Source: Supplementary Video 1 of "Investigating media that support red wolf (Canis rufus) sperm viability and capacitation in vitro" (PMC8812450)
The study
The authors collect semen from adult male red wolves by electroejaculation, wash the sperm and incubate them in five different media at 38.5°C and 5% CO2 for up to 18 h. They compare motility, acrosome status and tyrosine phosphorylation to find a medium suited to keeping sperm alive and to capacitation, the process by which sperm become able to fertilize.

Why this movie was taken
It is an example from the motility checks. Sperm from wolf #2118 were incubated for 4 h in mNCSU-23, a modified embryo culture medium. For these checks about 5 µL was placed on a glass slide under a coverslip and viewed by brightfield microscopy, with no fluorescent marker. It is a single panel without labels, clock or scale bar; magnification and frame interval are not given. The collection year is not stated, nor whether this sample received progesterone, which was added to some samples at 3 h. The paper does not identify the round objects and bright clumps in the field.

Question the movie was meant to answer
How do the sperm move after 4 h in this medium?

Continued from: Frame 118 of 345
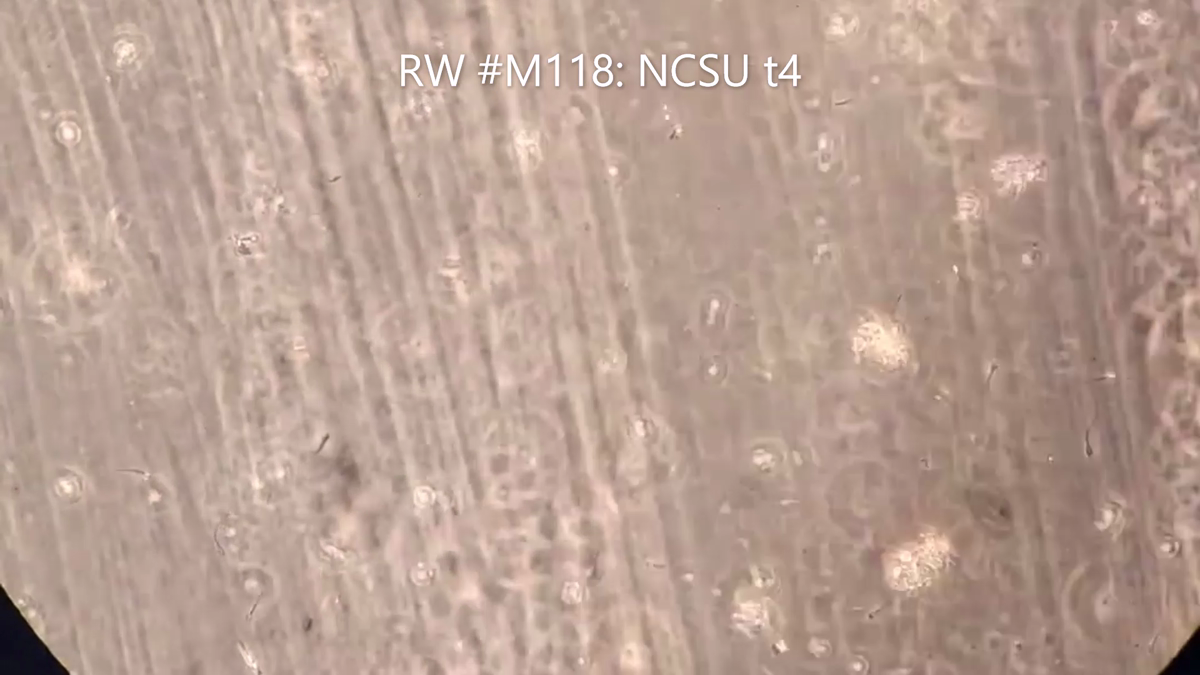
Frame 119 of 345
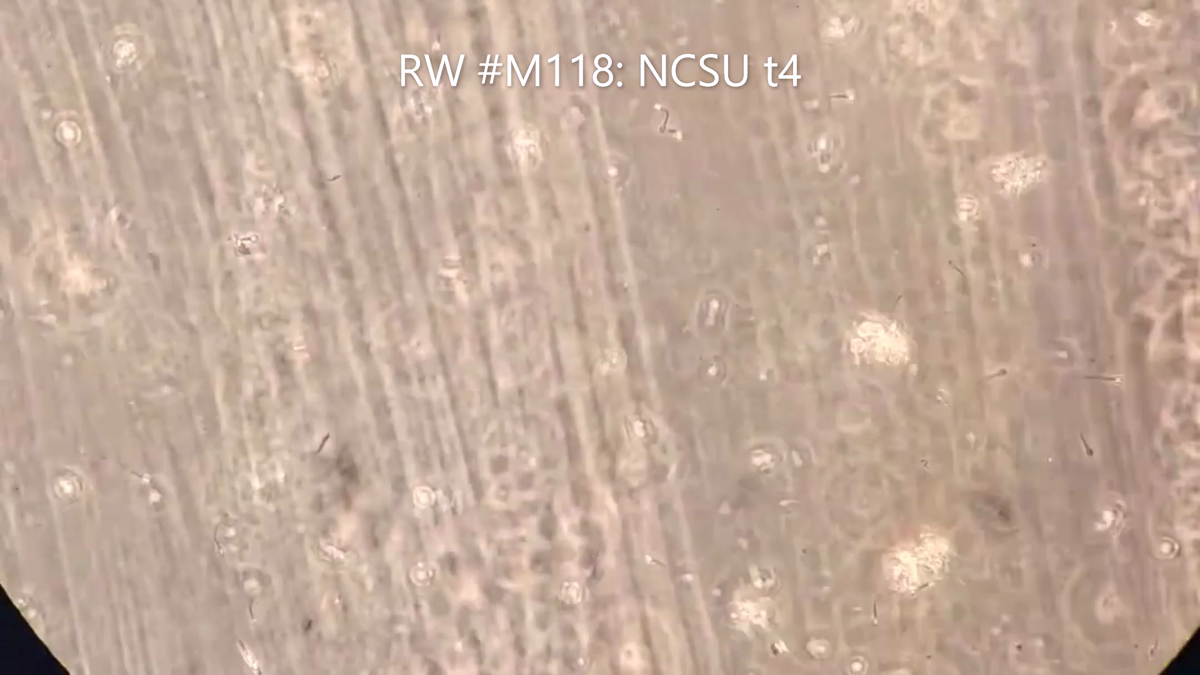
Several sperm swing their tails in this one frame by different amounts and in different directions, so their flagella are probably bending actively. The sperm that was below the middle clump and now lies to its right turns most: its tail goes from trailing below the head to lying almost sideways. The straight-tailed cell's tail moves from upright to an oblique lean around its held head, and the sperm beneath the lower clump brings its oblique tail upright. The clumps and round bodies stay put, so neither flow nor refocusing explains these swings well. That makes the last note's emphasis on focus too strong for these cells.

The sperm between the middle and upper clumps shifts slightly as its head turns from bright to dark, compatible with rolling. Near the top, the knot opens into a zigzag with a bright head at each end, most simply two overlapping or attached sperm. The rod-like cell remains still. One-frame swings cannot separate hyperactivation from the yaw of slow swimmers; of these cells, only the straight-tailed one is shown to be held.

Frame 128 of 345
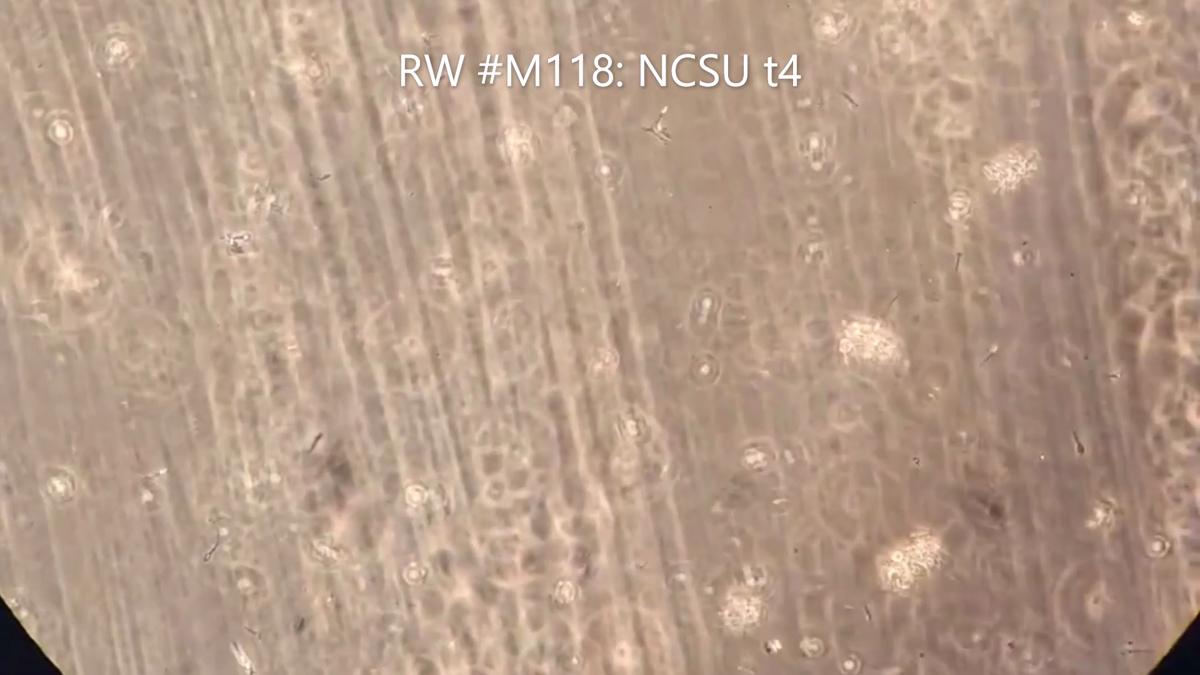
Sperm near the right side keep swinging as they go, so their dynein is driving repeated bends that still add up to slow travel. The sperm right of the middle clump brings its tail from sideways to below its head, then rocks between upright and oblique while its head climbs by more than half a visible length. The cell nearest the edge tips down, returns past flat and ends foreshortened, probably pointing partly out of plane, and has moved only slightly. The straight-tailed cell alone holds its head at one point, leaning and returning with the same regular alternation, so it is alive and tethered.

Two heads briefly look like open rings, then narrow and brighten, as flattened heads would when rolling, but because they change together, focus may contribute.

The knot near the top becomes three-armed, its dark bodies radiating from a bright centre, which favours sperm stuck together by their heads over one bent tail. Cattle sperm in culture also stick head to head while staying motile (PMC7463926). The rod-like cell stays unchanged. Slow travel with a rocking heading fits yawing swimmers, though it excludes neither a hyperactivated waveform nor capacitation.

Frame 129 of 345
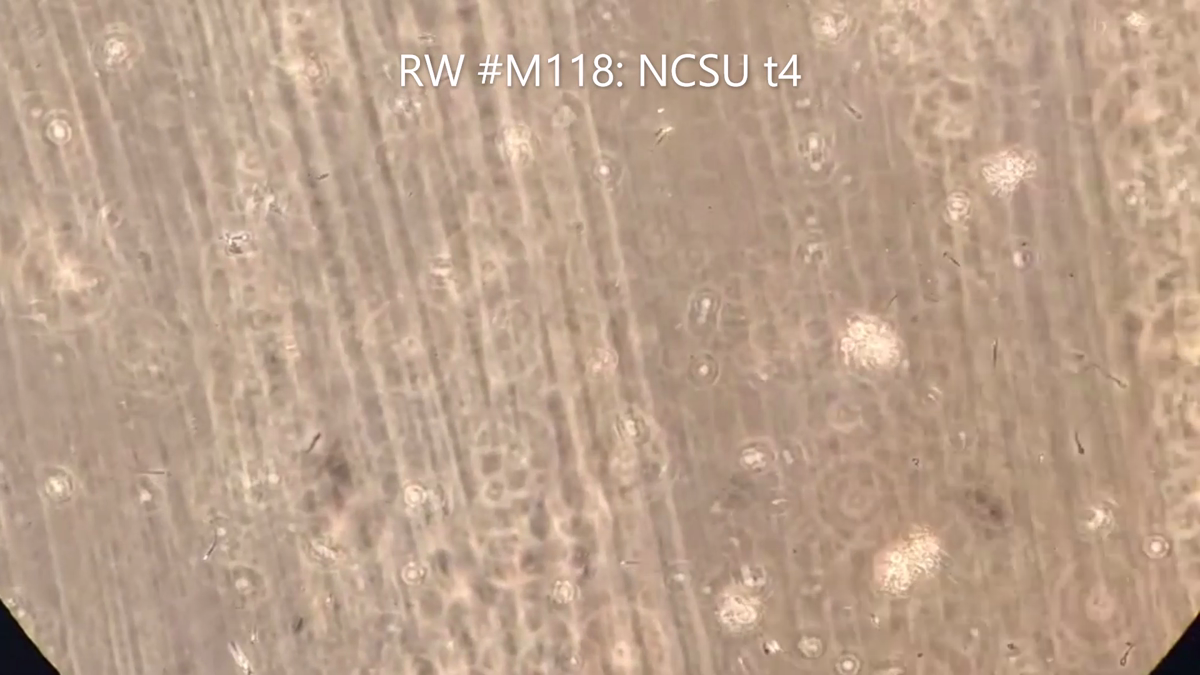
The sperm nearest the right edge is probably still bending its flagellum: foreshortened a frame ago, it now shows a long, gently curved tail stretched out behind a bright head that has shifted only slightly. That supports the earlier guess that it was pointing partly out of plane, and the shallow curve gives no sign of a deep hyperactivated bend, although one posture cannot define the waveform.

Other cells again change heading. The sperm right of the middle clump goes from oblique with a bright head to upright and dark, consistent with swinging plus rolling, while the one between the middle and upper clumps tips from upright to oblique. Near the lower right corner, a flat cell turns steep. These differing turns fit independent beating better than flow.

The straight-tailed cell barely changes. Near the top, the three-armed knot now shows a separate bright head beside short dark bodies, as expected of several sperm in contact. The middle clump loses its thread-like detail as brightness changes, so its structure need not have altered.

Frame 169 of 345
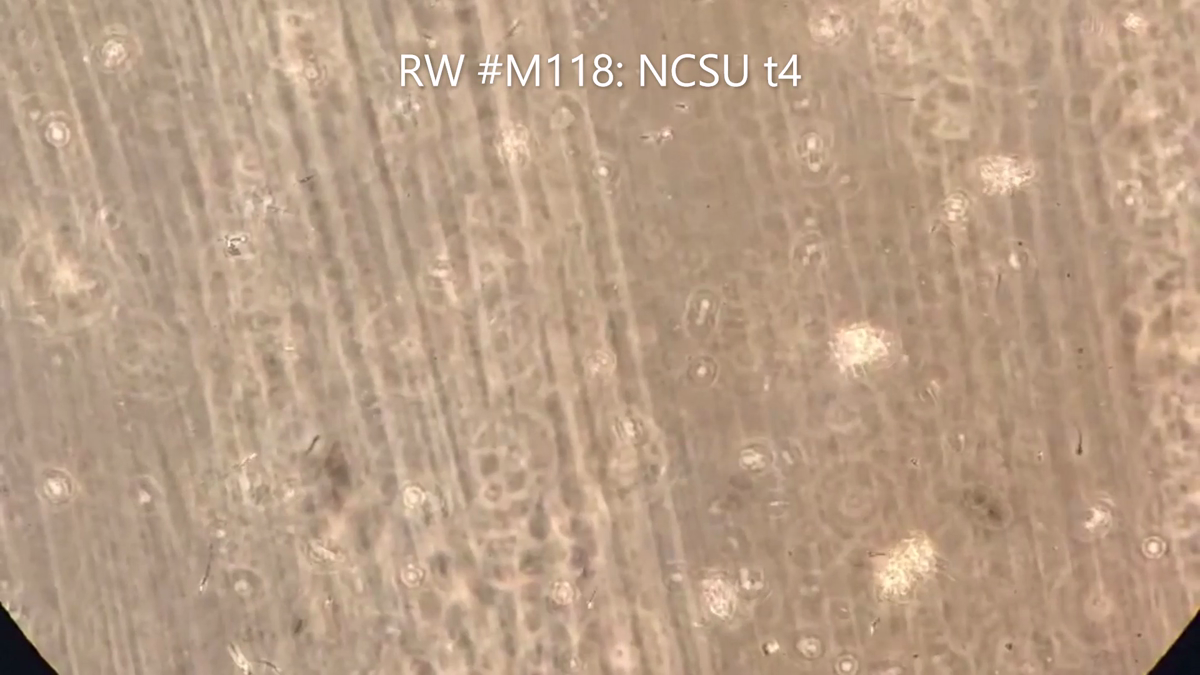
Several sperm are turning their beat into steady travel. The cell right of the middle clump climbs toward the upper clump, gaining roughly two visible lengths with its often-bright head leading and its heading rocking from side to side. The sperm ahead of it also edges upward while swinging, before it is lost from view. The one near the right edge moves about two lengths farther toward that edge, and toward the left a sperm passes a ringed body and gains about three. A beat whose sideways bends largely cancel would give this travel, and the different directions rule out a common flow. Persistent headings argue against vigorous, erratic hyperactivation, though the waveform is still unresolved.

Near the top, one sperm of the knot draws partly clear of the others, probably because it was only loosely attached or passing. The straight-tailed cell keeps its head in place, as expected if tethered, and the rod-like cell stays inert. The small clump left of the lower clump shifts and changes outline while its ringed neighbour holds nearly still. Attached beating sperm could be pulling it, but loose debris being nudged would look similar.

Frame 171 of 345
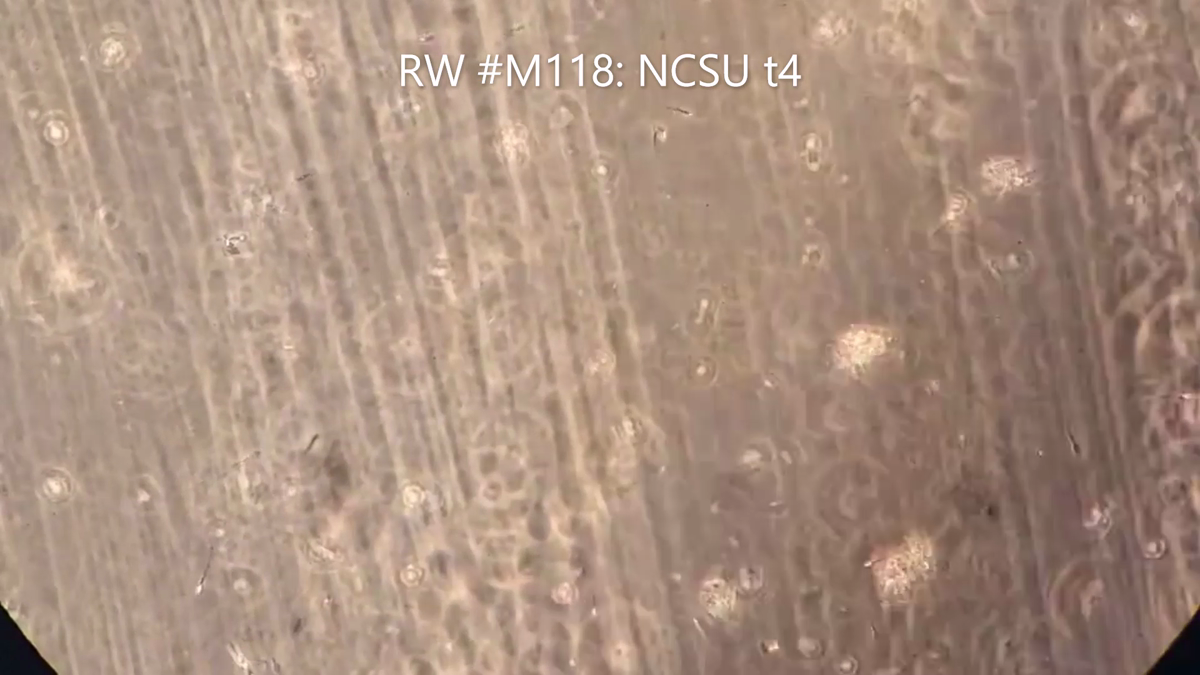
A few sperm are still swinging within these two frames, so their flagella are probably still bending, but the interval is too short to show travel. The straight-tailed cell tips from upright to an oblique lean in two steps while its dark head stays put, the same head-tethered swing as before. Near the top, the sperm that has drawn away from the knot changes from a short body to a slender streak, lying clear of the rest, while the knot itself turns from nearly flat to upright. Their independent turns, with a gap between them, show more than one live cell. At the left margin of the lower clump, a small sperm goes from dark to bright, through rolling or the changing light.

A shadow spreads in from the right, so the slow climber and its neighbours near the upper clump fade from view; their disappearance says nothing about speed or survival. The rod-like cell remains inert. Nothing here adds evidence for hyperactivation.

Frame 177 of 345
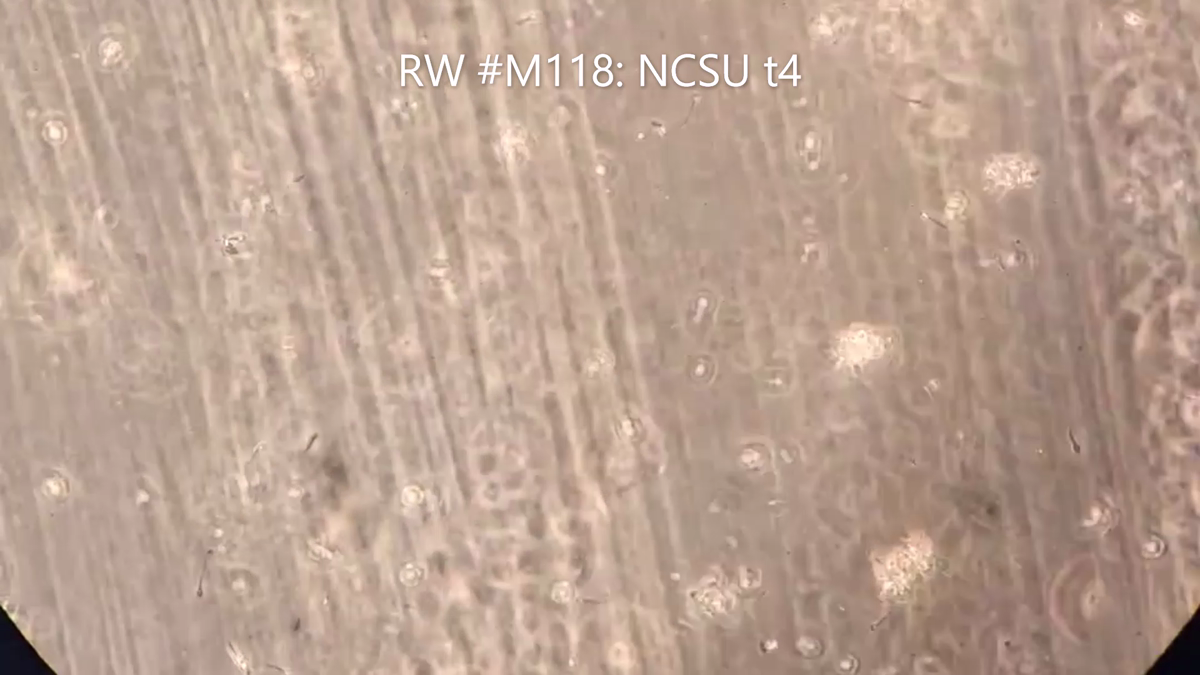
At least one sperm gains ground even over these few frames: near the top, the cell that had drawn away from the knot stretches flat, curves upward and moves farther off with its bright head leading. The rest of the knot stays at its spot, compact and turning. This separation fits a loosely attached or passing sperm that swims free, although how firmly it had been held cannot be seen. In the cell below a ringed body toward the left, the tail moves from oblique to nearly upright as its bright head turns dark, compatible with swinging and rolling. The straight-tailed cell is upright within this interval, its head unmoved.

As the shadow lifts, slender sperm reappear just below and above the upper clump. The lower one could be the slow climber or the cell ahead of it, but the gap in tracking prevents a speed estimate. A tail shows again beneath the lower clump. The rod-like cell remains inert, so motile and apparently immotile cells still coexist, without new evidence for hyperactivation.

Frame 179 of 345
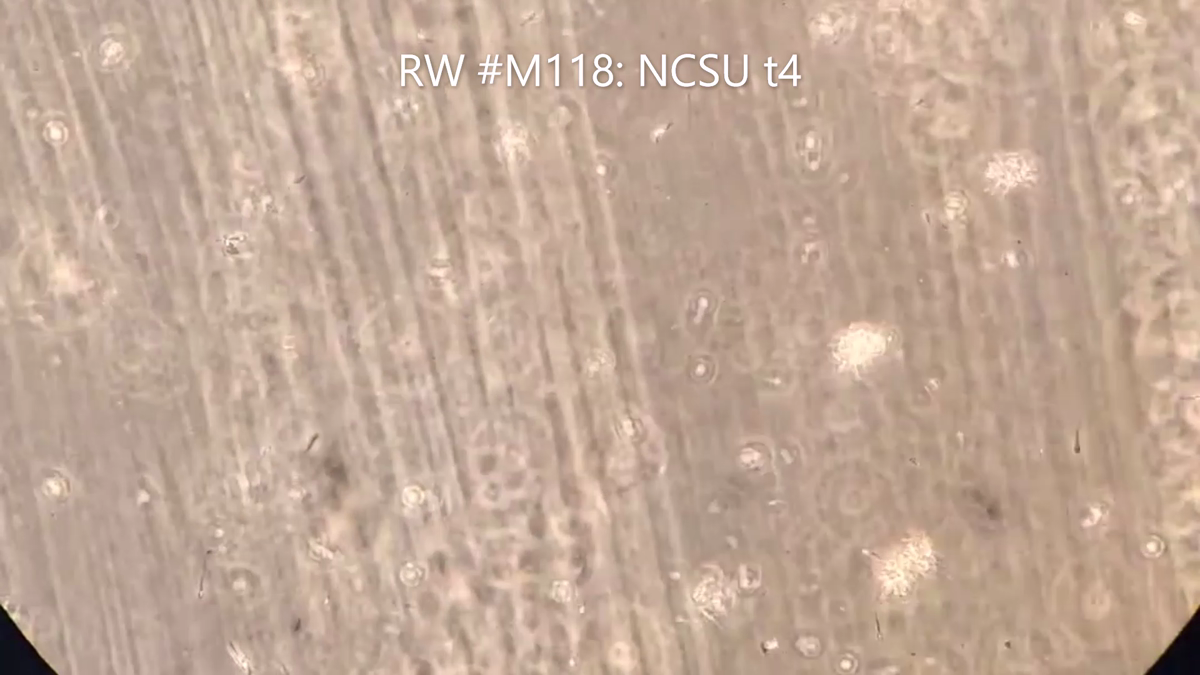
Sperm keep flexing their tails while no cell measurably travels over so short an interval, so at least some flagella are probably still supplied with ATP. The straight-tailed cell swings from an oblique lean to upright, mostly in the first frame and then slightly further, pivoting about a dark head that stays put. Beneath the lower clump, another sperm's oblique tail comes upright near the same spot. At the clump's left margin a small sperm again goes from dark to bright. That repeat suits a rolling, flattened head a little better than a one-off lighting change, although the field brightens here too.

Near the top, the sperm that left the knot shows only a faint upright tail as it nears the caption, while the knot keeps its place as a short oblique streak. The sperm around the upper clump become faint or compact, through focus, rolling or movement. The rod-like cell remains inert. These small pivots say nothing new about hyperactivation.

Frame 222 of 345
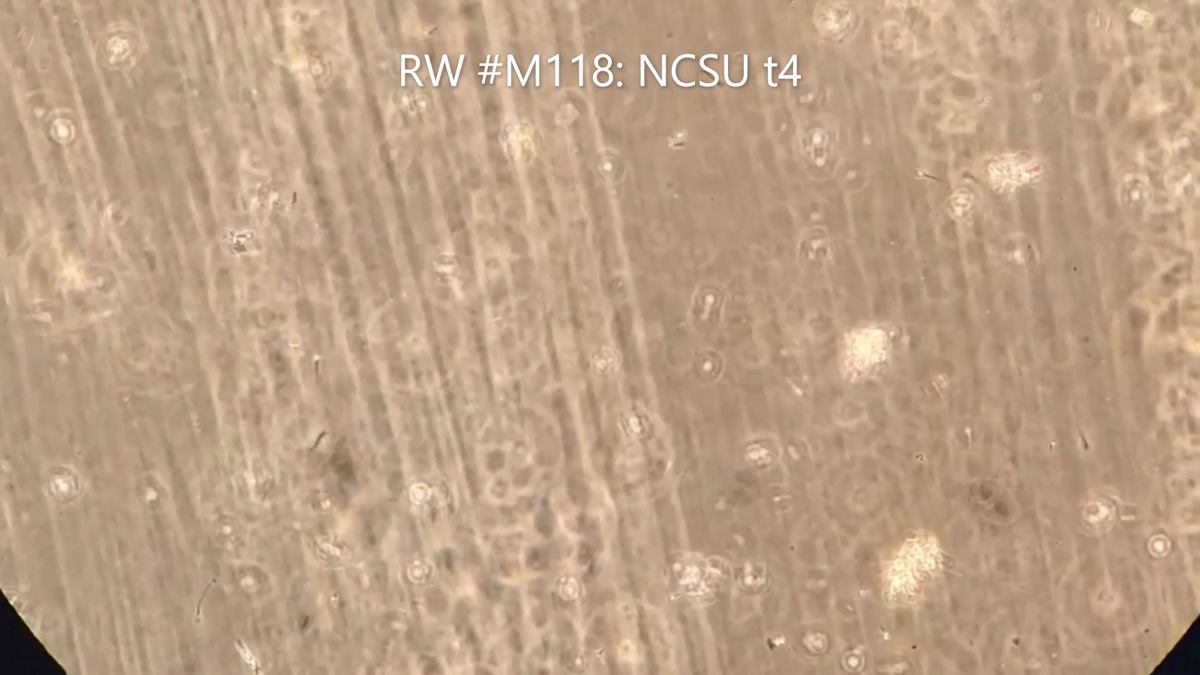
At least three sperm are turning their beat into forward travel, so their flagella produce more than pivots in place. Toward the left, one that starts faintly between a ringed body and the rod-like cell swims past the inert cell and gains about three visible lengths, its often-bright head leading and its heading rocking side to side. Another creeps head first the opposite way by nearly one length, its tail swinging. On the right, a sperm in the slow climber's path reaches the upper clump and passes along its edge. Opposed travel past stationary neighbours rules out flow as the main cause, and sustained headings fit bends that largely cancel rather than erratic hyperactivation, though the waveform stays unresolved.

The creeping sperm's head repeatedly switches between bright and dark, while the rod-like cell and the tethered straight-tailed cell keep heads of steady brightness. That contrast strengthens the case for rolling, since a head held on the glass could not roll. The creeping cell is probably the one seen below a ringed body earlier, so "slow swimmer" fits it. Tethered, travelling and inert sperm therefore coexist.

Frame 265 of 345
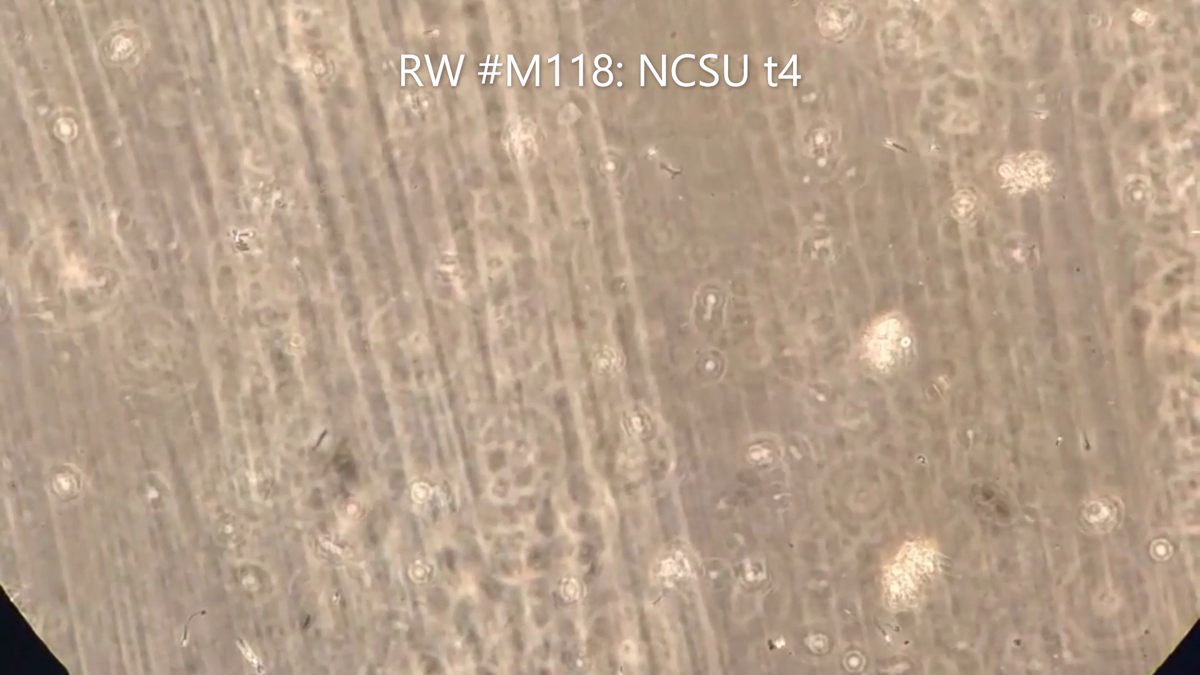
The clumps are now moving independently, which makes sperm attached to them and still beating the likeliest engine. The small clump left of the lower clump narrows and moves steadily away from its ringed neighbour; a sperm comes out head first at its leading lower edge and swings there, so live sperm are in contact with it. The middle clump moves the opposite way and changes outline, bringing a ringed body into view at its margin. The lower clump hardly moves, so neither stage drift nor common flow fits. This weakens my earlier "nudged debris" alternative, although debris carrying a few sperm would look similar.

Below the middle clump, an out-of-focus sperm creeps less than a length toward the right while its tail comes and goes. Near the right edge, a blurred bright oval passes a ringed body and moves on steadily by about three lengths, probably a sperm swimming at another depth. The creeping sperm toward the lower left gains about one more length, its tail kinked and ending in a dark knob. A retained cytoplasmic droplet or a folded tail could explain the knob; in boar semen such cells are rarer among fast, straight swimmers (PMC9759538). The straight-tailed cell stays tethered and the rod-like cell inert.

